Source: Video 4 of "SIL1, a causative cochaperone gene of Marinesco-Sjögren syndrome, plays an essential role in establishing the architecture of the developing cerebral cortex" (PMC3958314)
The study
SIL1 is a cochaperone of the ER chaperone HSPA5 and is mutated in Marinesco-Sjögren syndrome. The authors put plasmids into ventricular zone progenitors of ICR mouse embryos by in utero electroporation at E14 and follow the labelled cells.

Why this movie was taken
It belongs to a set comparing live control neurons (empty pSUPER vector) with SIL1-knockdown neurons (pSUPER-mSIL1#1) in the intermediate zone and cortical plate. This one is probably the knockdown. Green is EGFP, which fills electroporated cells and their progeny; it does not report SIL1. Coronal slices, 200 µm thick, were cut at E16 and imaged by confocal microscopy every 15 min for about 24 h, with focal planes merged (about 50 µm). Single panel; no clock or scale bar. White arrowheads are not explained.

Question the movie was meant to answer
How do the labelled neurons move and what shapes do they take over time?

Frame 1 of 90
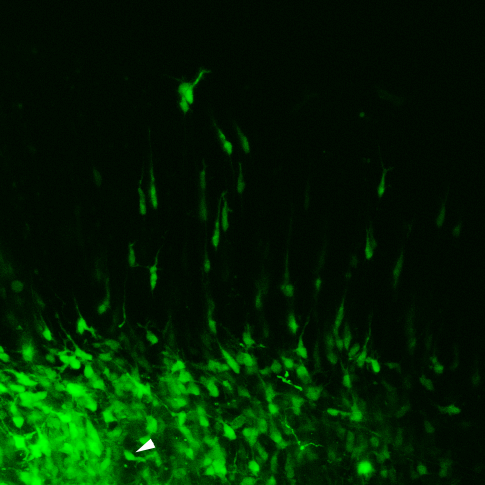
Newborn projection neurons are leaving the intermediate zone for the cortical plate of the embryonic mouse cortex, two days after their progenitors took up plasmid. Normally, ventricular zone progenitors produce neurons that pause as multipolar cells, extending and retracting several processes. They then become bipolar and climb along radial glial fibres toward the pia: the leading process extends, the centrosome advances, and microtubule and actomyosin forces bring the nucleus after it. SIL1 is a nucleotide exchange factor that helps HSPA5 release its client proteins in the ER, so losing it could impair the folding of surface or secreted proteins that migration needs. The experiment asks whether knockdown changes movement or shape; this slice is probably knockdown, but EGFP only marks electroporated cells.

At the start, the population spans these stages. Most labelled cells are crowded deep, with rounded or irregular somata and processes in several directions, as expected of multipolar cells, including the arrowed one. Above them, sparser spindle-shaped neurons point a leading process toward the pia, and one trails a long, thin process, possibly a nascent axon. Some leading processes branch, and a small cluster has already got well ahead. So at least some cells can polarise and enter the plate; one frame cannot show their speed or whether the deep cells are delayed.

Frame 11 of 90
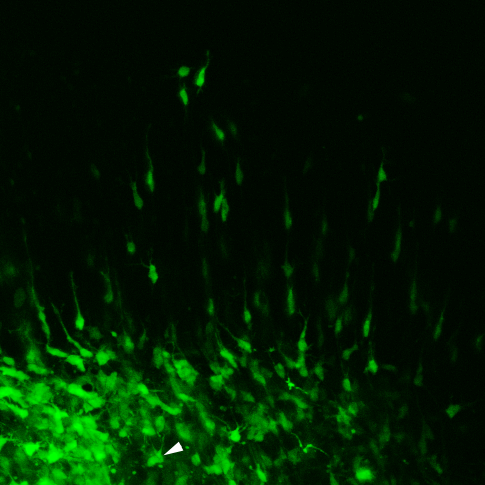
Over about 2.5 h, neurons at the top of the intermediate zone are switching from multipolar to bipolar, and those already in the plate climb at uneven speeds. One border neuron keeps its side processes for the first half of the interval, then loses them, leaving a rounded soma under one lengthening leading process. Its soma hardly advances, so polarity is settled before the nucleus is pulled forward, probably as microtubules and the centrosome commit to one process.

In the plate, one bipolar neuron creeps, then jumps toward the slower cell above it, which fits saltatory nucleokinesis. A nearby neuron with a branched leading process scarcely moves, perhaps because its pull is divided. The leading cluster separates into three cells, one climbing ahead.

The arrowed cell drifts sideways and now bears several thin processes, so it remains multipolar. If this is knockdown, SIL1 loss has not blocked polarisation or climbing in every labelled cell; a delay needs comparison with control.

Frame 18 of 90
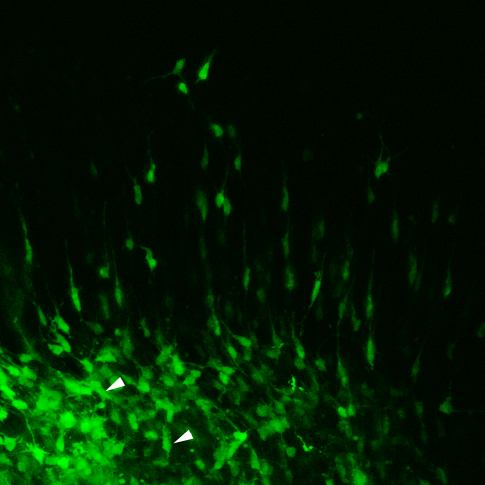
The first arrowed neuron now makes the multipolar-to-bipolar switch deep in the intermediate zone and then moves its soma. Around mid-interval it exchanges several thin processes for a narrow soma beneath one pia-directed process, still at its original depth. In the last 30-45 min the soma stretches up that process and rises by about its own length, as expected if nuclear translocation follows polarisation. A second arrowed cell elongates and curves within the crowd, but overlap hides whether it has polarised.

Border cells enter the plate: one with a branched leading process climbs steadily, its soma narrows and it drags a trailing process. Farther up, a follower catches the slower neuron, leaving two somata side by side amid spreading thin processes. The foremost cluster gains little ground, though one cell grows a long sideways process, possibly an axon.

Polarity may be reversible: one bipolar border neuron seems to become irregular and side-branched late on, although a neighbour may overlap it. Whether SIL1 loss contributes cannot be judged without control.

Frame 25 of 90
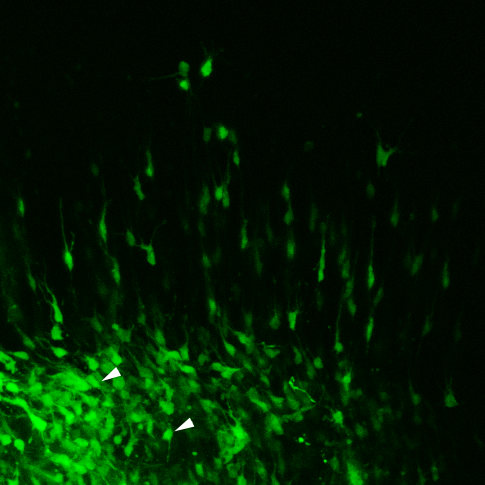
Polarising and climbing remain separate steps. Two side-branched neurons at the border first align one above the other; the upper then narrows and extends a forked leading process toward the pia, while its soma gains little ground. A bipolar neuron already in the plate barely moves at first, then advances several times farther, consistent with the nucleus catching up with a leading process built earlier. A rounded cell beside it stretches into a spindle as it climbs.

The first arrowed neuron does not follow up its jump: it rises slightly for another 15-30 min and stops, its soma shortens, and its clearest process now points back toward the ventricle. It stays aligned but is not yet climbing efficiently; that process may be a nascent axon, since in other work axons start from ventricle-directed or sideways processes of multipolar cells (PMC4231986).

Two plate neurons with spread leading branches also move little. The foremost neuron has stalled and replaced its tapered process with a short, fine tuft, perhaps beginning dendrite formation or merely pausing. A SIL1 effect still cannot be inferred without control.

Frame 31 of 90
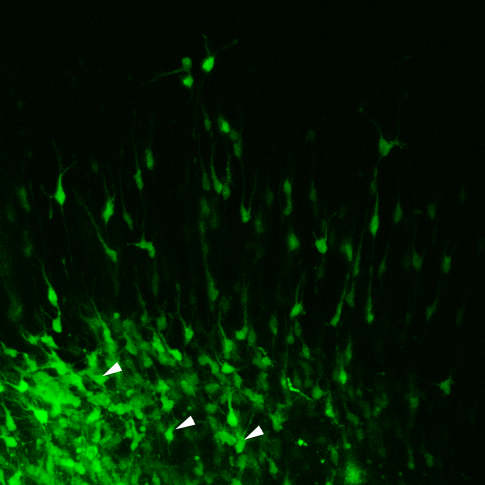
Bipolar neurons climb the plate in bursts, while the arrowed cells deep in the intermediate zone make no headway. On the left flank of the plate, one neuron creeps at first, then its soma surges upward mid-interval and slows again, probably as actomyosin and microtubule motors release the nucleus in a saltation. Its leading process sprouts side branches while the soma is still moving, and it slows beneath them with a thin process trailing behind.

Branching accompanies slow progress elsewhere: a slender plate neuron advances slightly but becomes round beneath several short processes, either pausing or losing polarity. The foremost neuron's tuft lengthens into two diverging branches with the soma nearly parked, favouring early dendrite formation over simple retraction.

Deeper, the elongated arrowed cell turns angular, and the lower one loses its clear ventricle-directed process, weakening my axon guess. A third arrow marks an irregular cell near the base, while a neuron just above it clears the crowd, upright with a stout pia-directed process. Neighbours thus differ in progress; whether SIL1 knockdown holds back the slower ones remains unknown.

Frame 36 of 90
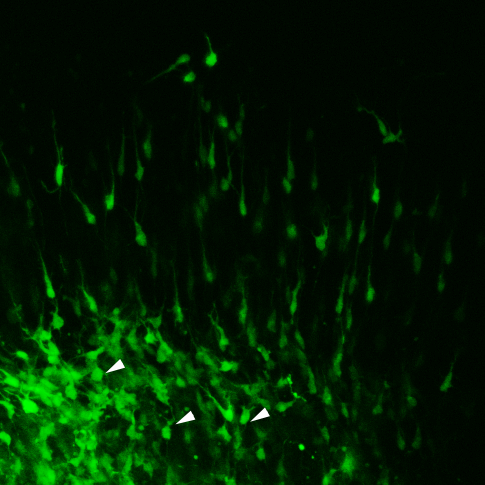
Several plate neurons settle on a single leading process over these 75 minutes. On the left flank, the neuron that had jumped keeps climbing as its largest leading branch retracts by mid-interval; another side process stays in place and ends up curving behind the soma. A neuron with a sideways process becomes a spindle within the first half of the interval, and one with a forked leading process keeps a single limb. Retracting the losing branch probably focuses traction and microtubules along one path. On the right flank, the broad branched outline separates into two adjacent somata, one slim beneath a leading process and one still branched, so the follower that caught up there had been overlapping its neighbour. Another branched neuron hardly moves.

The foremost neuron also loses one of its two branches, so exploratory remodelling now fits better than my early-dendrite reading. At the lower right, an isolated cell that has been side-branched since the start narrows into an oblique spindle.

Deeper, the third arrowed cell becomes more compact and rises beside its stout-process neighbour, which gains little. The other two arrowed cells scarcely advance, one still angular. Branching and irregular shape are therefore reversible in some cells, but without control this says nothing about SIL1.

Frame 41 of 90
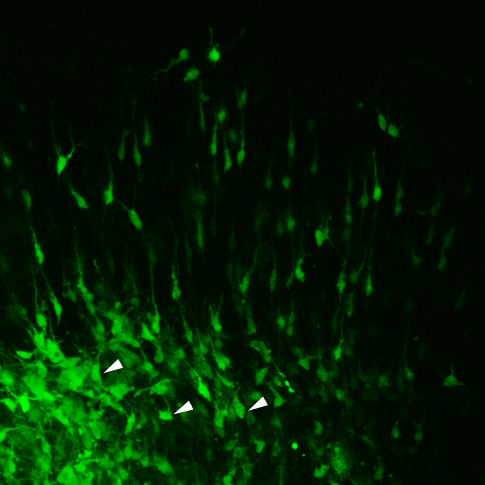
Leading-process branches reappear, so the single-process state seen earlier is temporary in some cells. The left-flank neuron that had just lost its branches sprouts again within about 15-30 min, then holds a fork above its soma and gains little ground. The foremost neuron regrows a second fine branch while nearly parked. Both probably are sampling paths with renewed actin-driven protrusion.

The isolated lower-right neuron holds its spindle for the first half-hour, then becomes triangular with side processes again. It had been multipolar for its first 8 h, so its first polarisation lasted only about an hour; without crowding, this is a clearer bipolar-to-multipolar reversal than the earlier overlapping case.

Commitment pays off elsewhere: the stout-process neuron finally climbs out, fastest late on, and a border spindle keeps rising. The second arrowed cell, within the crowd, narrows upright without climbing; the first rises slightly but turns angular with short processes; the third lengthens.

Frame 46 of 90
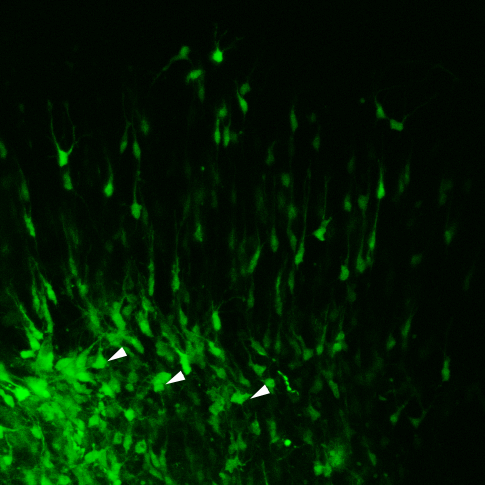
Polarity is being regained in some neurons and lost in others. The isolated lower-right cell, triangular an hour ago, narrows from mid-interval into an upright spindle with a pia-directed process, so its failed first attempt is followed by a second; microtubules and the centrosome have probably recommitted to one side.

Deep in the intermediate zone, the first arrowed neuron makes its clearest advance so far. Its soma moves up a thin process within about 30 min, briefly leaving a tail, and then stops as a compact, angular mass against a neighbour. The merged planes hide where one cell ends, but it has moved without becoming a stable bipolar cell. The second arrowed soma, in the crowd, shortens into a pear beneath a thin process; the third turns sideways, losing its alignment.

The left-flank neuron lengthens both limbs of its fork while its soma gains little, and a follower catches up from below, which fits unresolved branch choice slowing nuclear movement. The right-flank pair draws apart, confirming two cells.

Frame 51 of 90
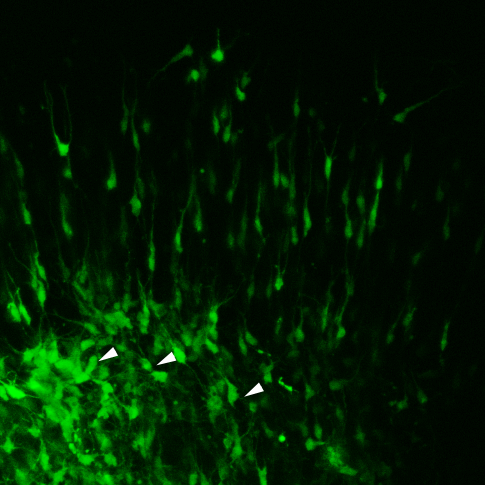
Regained polarity now pays off in movement. The isolated neuron that had recovered its spindle shape climbs steadily, and a plate neuron with an angular, side-branched soma makes the longest advance. It hardly moves at first, then loses its side processes and jumps up a single leading process; the tip of that process forks only afterwards, and the soma keeps rising toward the fork. A distal fork therefore need not stop the nucleus, which weakens my branch-choice explanation, although the largest step came before it. The left-flank neuron lengthens both limbs again with little soma gain, so forks close to the soma may hold it more firmly.

On the right flank, the lower cell loses one of its two arching processes and tapers into the other, which runs obliquely. The foremost neuron, still parked, thins its tuft to one main process.

Deep down, the first arrowed cell's angular mass resolves late into two bodies, so part of its shape was probably an overlapping neighbour; a division cannot be excluded. The arrow follows the smaller, upper one. The second arrowed cell elongates without climbing, and the third turns upright again.

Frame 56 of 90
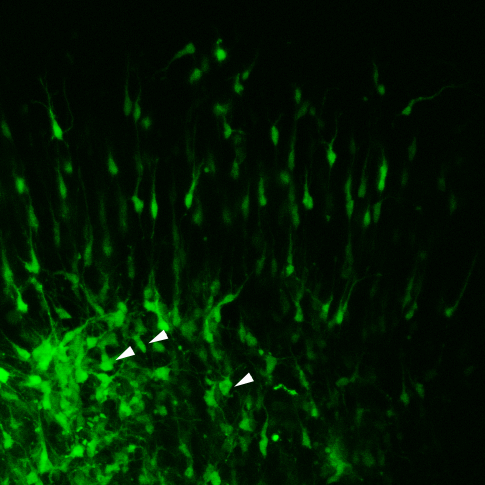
Two hesitating neurons now commit. The left-flank neuron resolves its long-standing fork: around mid-interval its soma narrows and slides into one limb, leaving the other as a thin process curving from its side. The nucleus thus moves before the losing branch is gone, so losing a branch need not come first; centrosome position and unequal pull probably decide the route.

The first arrowed neuron leaves its compact neighbour behind, becoming a small, slanted spindle as it climbs. Separate movement favours overlap as the cause of the earlier angular mass. The second arrowed cell, beside the dense crowd, broadens sideways, then ends triangular with a pia-directed process; the third, now deepest, becomes angular again.

In the plate, one bipolar neuron creeps, then rises sharply in the last 30-45 min, another burst consistent with nucleokinesis. The parked foremost neuron shortens its remaining process to a stub, further weakening my early-dendrite reading. The recovered lower-right neuron keeps climbing behind a long, oblique process. Without control, none of this isolates a SIL1 effect.

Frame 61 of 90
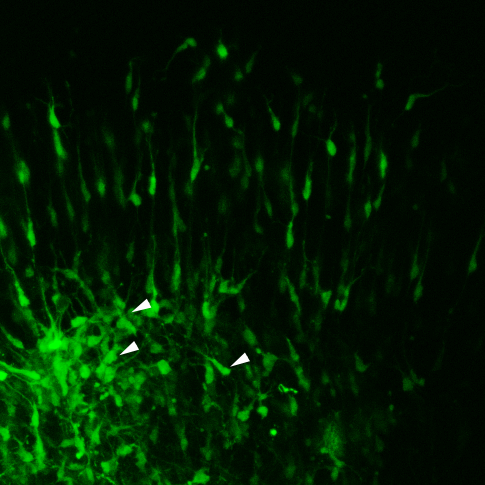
The third arrowed neuron, the deepest, repolarises before it migrates far. It stays angular for about 30 min, then extends a long process obliquely toward the pia and tapers into it, while its soma rises only modestly. Its cytoskeleton is probably committing to that side, although an overlapping fibre could exaggerate the process length. The first arrowed cell keeps climbing, by more than two soma lengths, but loses its clear spindle outline among neighbours, so bipolar shape is not required for every advance. The second, beside the crowd, elongates with little progress.

The recovered lower-right neuron pauses briefly, then climbs steadily along its oblique process, leaving a long, thin trailing process, possibly an axon. On the left flank, the formerly forked neuron advances slightly as its abandoned limb fades; a follower rises faster and ends just beneath it. The foremost neuron remains nearly parked but regrows a fine process from its stub, supporting exploration over lasting retraction.

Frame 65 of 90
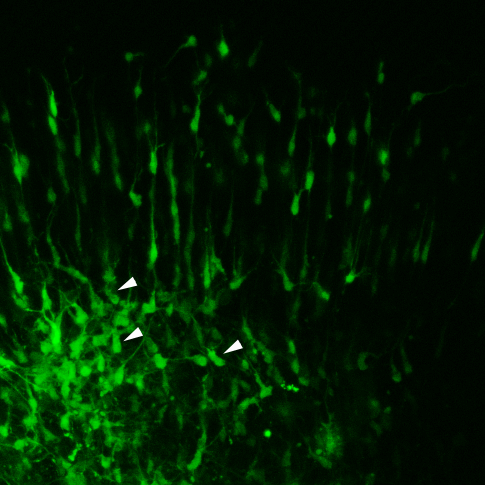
Polarity set deep in the intermediate zone can fail before it yields migration. The deepest arrowed neuron loses its long oblique process within about 15 min, then becomes angular and ends compact beside a neighbour, so the commitment I described an hour ago was brief or exaggerated by an overlapping fibre. The first arrowed cell keeps its pace, rising more than a soma length to the border as a small rounded body with irregular processes, so it too climbs without a clear bipolar shape. The arrowed cell beside the crowd elongates, then shortens beneath a pia-directed process, with modest gain.

Other cells convert polarity into movement. From mid-interval, a neuron separates from the brightest cluster as its soma rises along a process already in place, as expected of nuclear translocation. A bipolar border neuron climbs steadily, without an obvious burst.

High in the plate, a spindle rises and rounds beside a short sideways process, and a right-flank neuron rounds while keeping its oblique process. Both may be pausing or nearing the end of locomotion; the foremost neuron remains nearly parked.

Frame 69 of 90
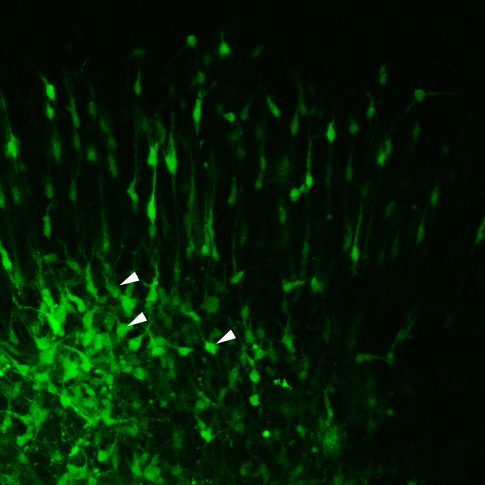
Switching to bipolar and hauling the nucleus come in clear order here. A side-branched border neuron loses its lateral processes while its soma barely moves, then jumps upward in the last 15 min beneath one leading process. A bipolar plate neuron also creeps before rising fast over the last 30 min, probably as actomyosin and microtubule motors translocate the nucleus. Its thick-bodied neighbour climbs more evenly.

In the intermediate zone, an unarrowed soma moves steadily along its long oblique process toward a point where several processes meet, perhaps on a shared fibre. The deepest arrowed cell's neighbour slides sideways along its own process, so cells here also travel tangentially. The arrowed cell itself stays compact, rising slightly.

The arrowed cell beside the crowd climbs modestly but turns from upright to triangular, and the uppermost one elongates with little gain. One border neuron even swings sideways and stalls. Stable polarity thus favours fast climbing, though slower movement does not require it.

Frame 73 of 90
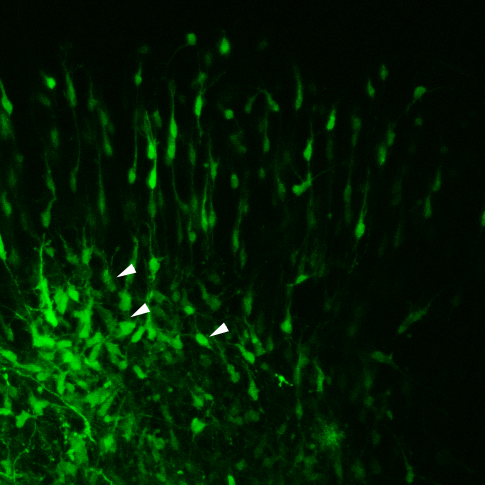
Choice of leading process is being revised in the crowded intermediate zone. A bright neuron on its left side holds a long sideways process for most of the hour; that process then thins away while a stout pia-directed one comes to dominate, its soma almost in place. Microtubules have probably been redirected, although an upright neighbour lies over the same line and could contribute. Just below the plate, several somata narrow and lean toward a shared meeting point of processes, strengthening the common-fibre guess.

Bursts continue higher up. A border neuron rises, pauses, then jumps in the last 15 min as a rounded soma under a thin process, and a left-edge plate neuron also gains most ground late. Another plate neuron surges by mid-interval, leaving its companion nearly still between spreading branches.

The deepest arrowed cell stretches obliquely, then becomes oval after slight progress; the middle one broadens sideways, and the uppermost edges upward. The formerly forked left-flank neuron loses its clear leading process and rounds high in the plate, pausing or perhaps finishing locomotion.

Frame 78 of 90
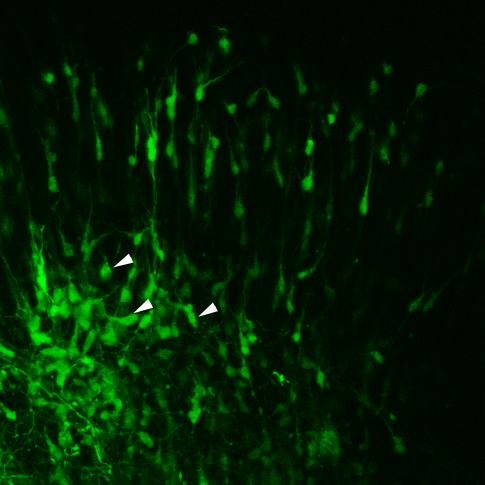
Polarity chosen earlier now pays off at the left of the crowd: the bright neuron with the stout pia-directed process climbs, gaining most by mid-interval, as expected when nuclear translocation follows process selection. In the plate, the neuron left between spreading branches loses them, becomes upright and rises beneath its companion. Two stacked neurons also close up as the lower one catches the upper, while a long-process neuron to the right climbs evenly.

The arrowed cells differ more in shape than in progress. The deepest turns upright and reaches toward a small soma above it, then climbs modestly; contact is possible, but merged planes cannot prove it. The middle one draws out a long sideways process with little advance. The uppermost rounds beneath a thin pia-directed process.

Near the plate's top, a spindle grows a stout oblique branch late on, perhaps exploring or starting dendrite formation. At the lower right, one broad outline resolves into two parallel spindles, more likely overlap than division.

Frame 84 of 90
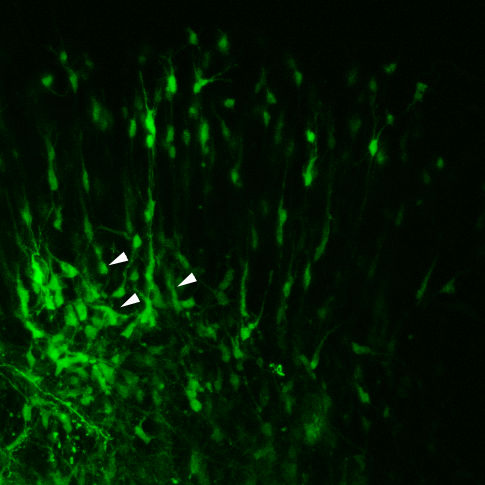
Locomotion at the top of the plate is slowing as neurons below are still choosing polarity. On the right flank, the long-process neuron climbs fastest over the first 45 min to 1 h, then decelerates and shortens beneath a forked leading process. Its long trailing process persists, probably a nascent axon. The spindle with the stout oblique branch keeps it while its soma rises little, slightly favouring dendrite formation over brief exploration. The lower-right pair diverges, one cell staying bipolar and the other turning triangular, which confirms overlap rather than recent division.

At the crowd's left edge, a compact neuron stretches toward the pia from mid-interval and its soma follows. Its bright neighbour stops climbing and its process becomes branched, so the payoff was temporary.

The deepest arrowed cell turns angular, then narrows upright and gains ground, passing the middle one, which becomes broad and branched; the uppermost elongates without climbing and has now stayed at the border for about 5 h. Nonmigrating debris, nearly still until about 16 h, now drifts pia-ward, so the very small gains of these last two are no more than tissue drift.

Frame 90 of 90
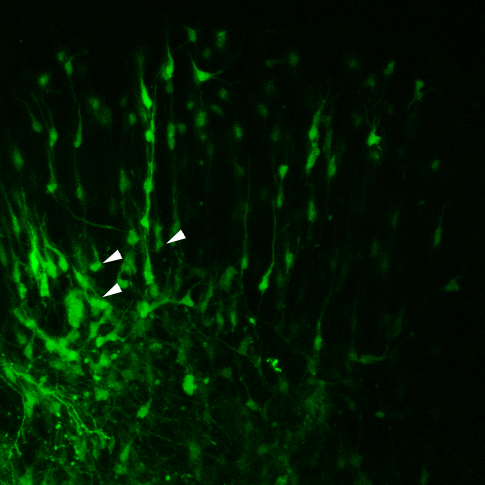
Commitment to one leading process is now carrying several neurons into the plate, including the third arrowed cell, which was the deepest of the three until about 20 h. It rises steadily as a slim spindle, far outpacing the slight drift of debris, so this climb is genuine migration. The other two barely advance: one rounds beneath a thin process and the other stays broad and irregular.

A border neuron with side processes becomes bipolar along its oblique process, creeps, then jumps late, as expected when nuclear translocation follows polarisation. In the diverging lower-right pair, the spindle shortens and waits, then jumps more than a soma length in 15 min, while its triangular neighbour hardly moves. The upper of two stacked plate neurons pulls away from its companion.

Near the top, the right-flank neuron becomes irregular beneath several fine branches, and the obliquely branched one keeps two diverging processes; both are probably ending locomotion and starting dendrites. If this is knockdown, some cells still complete the sequence; whether the stragglers reflect SIL1 loss requires control.

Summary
Newborn projection neurons leave the intermediate zone by selecting a pia-directed leading process, after which the cytoskeleton probably pulls the nucleus along it. At 0 h, most labelled cells crowd the intermediate zone with multipolar or irregular shapes, while a few bipolar neurons are already in the cortical plate. By 2.5-6 h, border cells lose side processes before their somata advance much. Plate neurons then alternate creeping with jumps of 15-45 min, especially at 7.5, 13.75 and 17 h, while others climb evenly. The deep crowd gradually empties: the share of labelled area lying above the starting border rises from about 7% to 53%.

Polarity is reversible: one isolated neuron is multipolar for about 8 h, a spindle for an hour, triangular by 10 h, a spindle again by 11.25 h, and then climbs. The arrowed cells alternate long waits with real climbs. The first polarises and rises about one soma length near 4 h, waits, climbs from about 10.5 h to the border by 16 h, then stalls there. The second stays in the crowd for about 14 h and gains least. The third enters the plate as a spindle between 20.75 and 22.25 h. Near the pia, several neurons slow or round; some branch, probably beginning dendrites.

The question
The neurons move radially at uneven speeds, with pauses, bursts and occasional sideways travel. Their usual sequence is multipolar, then bipolar, then nuclear advance (frames 11, 18, 69 and 90), but branches and side processes return in some cells (frames 41 and 65), and the first arrowed cell climbs without keeping a clear spindle shape (frames 61-65). The movie answers clearly how these neurons move and change shape, within the limits of merged planes and crowding, and only partly for individual deep cells. Debris is nearly still until about 16 h and drifts slightly pia-ward later, so the first and third cells' climbs are migration, but the small late gains of the first two are not.

A companion full-field movie of the same length, probably the control, gives a comparison but not a test. Its three arrowed cells start at the plate border and reach the upper plate by about 15-18 h. If the magnification is the same, the first and third cells here climb nearly as fast once they move; what sets these arrowed cells apart is the many hours spent irregular and nearly still. But they also start deeper, each set was hand-picked, and neither movie names its treatment, so a SIL1 delay is suggested at most, not shown.

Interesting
1. An isolated neuron polarises for about an hour, becomes multipolar, and polarises again within about 2 h (frames 36-46). Polarity may need continual maintenance rather than a single commitment. I am confident of the shape change, not its cause. Centrosome and microtubule-tip imaging, with control, knockdown and RNAi-resistant SIL1 rescue, would test it.

2. A forked neuron's soma enters one limb before the other disappears (frame 56), and another, which jumped beneath a single process, keeps advancing after its tip forks (frame 51). Unequal pull or centrosome position may choose the route. I am fairly sure of the order, not the mechanism. Labelling centrosome, nucleus and myosin, then cutting one limb by laser, would test it.

3. Processes converge beneath the plate (frames 69-73), and several somata stand in a line by frame 90. They could share a radial glial fibre or follow one another, but projection could align separate cells. Confidence is low to moderate; nestin labelling with unmerged three-dimensional imaging would distinguish these.

